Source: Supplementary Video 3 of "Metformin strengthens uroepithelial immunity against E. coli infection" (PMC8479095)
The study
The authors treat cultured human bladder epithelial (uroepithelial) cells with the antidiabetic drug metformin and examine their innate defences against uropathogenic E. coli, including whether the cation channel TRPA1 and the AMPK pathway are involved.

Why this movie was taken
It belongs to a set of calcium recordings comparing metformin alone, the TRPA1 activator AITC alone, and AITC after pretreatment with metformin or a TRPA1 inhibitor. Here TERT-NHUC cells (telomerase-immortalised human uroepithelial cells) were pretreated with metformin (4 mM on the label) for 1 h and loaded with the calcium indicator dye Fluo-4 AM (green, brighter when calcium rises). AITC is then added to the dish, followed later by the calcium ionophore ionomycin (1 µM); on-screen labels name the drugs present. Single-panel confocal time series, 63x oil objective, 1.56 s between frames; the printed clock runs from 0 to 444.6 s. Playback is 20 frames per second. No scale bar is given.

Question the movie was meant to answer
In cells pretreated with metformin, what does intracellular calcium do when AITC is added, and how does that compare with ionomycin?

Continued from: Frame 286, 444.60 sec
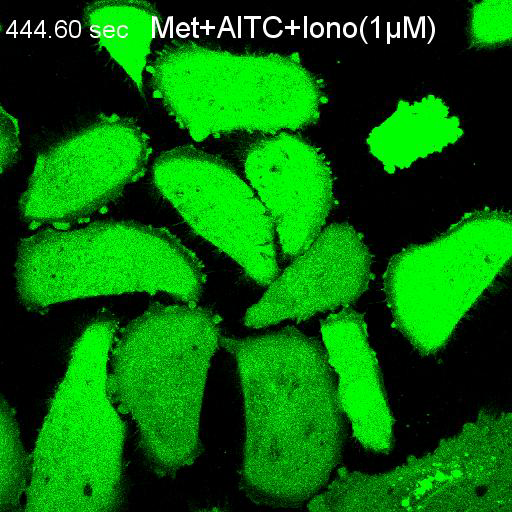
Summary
Uroepithelial cells keep cytosolic calcium low by balancing leak with pumps, so opening TRPA1 should produce a rise. After an hour in metformin, the cells showed only slow, uncoordinated Fluo-4 drift until 10 µM AITC was added at 154 s. Nearly every cell then brightened together by 7 to 17%, peaking at about 168 to 175 s; most had returned by 200 s and then sank below their starting level. A second small rise followed 300 µM AITC (271 s), peaking in most cells 9 to 24% above the level just before it, between about 289 and 304 s, and then partly relaxing. No large or lasting signal, oscillation or wave developed. Ionomycin was added at 388 s. A first trace of rise appeared in the lowest cells at 404.04 s, and the whole field brightened at 405.60 and 407.16 s, in a top-to-bottom pattern that probably reflects scanning. By 410.28 s the cells had largely reached a plateau, which lasted to 444.60 s with drifts of a few per cent in individual cells, although saturation hides changes in the brightest. Small dye-excluding spots became distinct by about 435 s, and one cell formed a rounded marginal lobe, without general rounding or lysis.

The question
In these metformin-pretreated cells, AITC evoked small, brief Fluo-4 rises, easily missed by eye, whereas ionomycin evoked a large, sustained one, about three- to tenfold with saturation, in every cell in view. The AITC peaks were only a few per cent of the ionomycin rise, so dye and available calcium were not limiting. The study's other recordings give context. With AITC alone, 10 µM gives a similar transient (about 11% in diffuse signal), but 300 µM raises diffuse signal by a median of nearly 80% and brightens perinuclear organelles strongly; after metformin, the corresponding lasting gain is under 20% and the granules do not brighten. With the TRPA1 inhibitor A-967079, 300 µM still gives about 40%. This fits metformin blunting the high-dose response while leaving the low-dose one intact. It does not show how: action on TRPA1, AMPK, desensitisation or altered clearance all remain possible, and each condition is one dish with its own cells and dye load.

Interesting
1. Both AITC doses evoked small, synchronous transients despite metformin. Their timing is clear, their cause is not. Adding metformin in the metformin-alone recording produced no such bump, and ionomycin produced none for about 15 s, so disturbance of the dish is an unlikely explanation; AITC acting on the dye, or entry outside TRPA1, remains possible, since a smaller bump persists with the inhibitor. Calcium-free medium, vehicle additions, TRPA1 knockout and a ratiometric indicator would separate these.

2. The ionomycin rise swept the field in about two frames after a lag of 16 to 17 s. The share of the rise completed at 405.60 s increased from about 5% at the top to about 70% lower down, as expected if separate cells rose almost together while the frame was scanned. Ionophore arrival could also contribute. Faster imaging, or scanning in the opposite direction, would decide.

3. Dye-excluding spots became distinct in several cells about 30 s into the plateau, and teeth at one margin of the upper granular cell merged into a rounded lobe within about 10 s of the rise. Swollen mitochondria or ER, vacuoles and a local bleb are plausible, but a focus shift is a serious alternative for the spots, so confidence is low to moderate. Z-stacks with mitochondrial, ER and membrane markers, with and without external calcium, would test this.

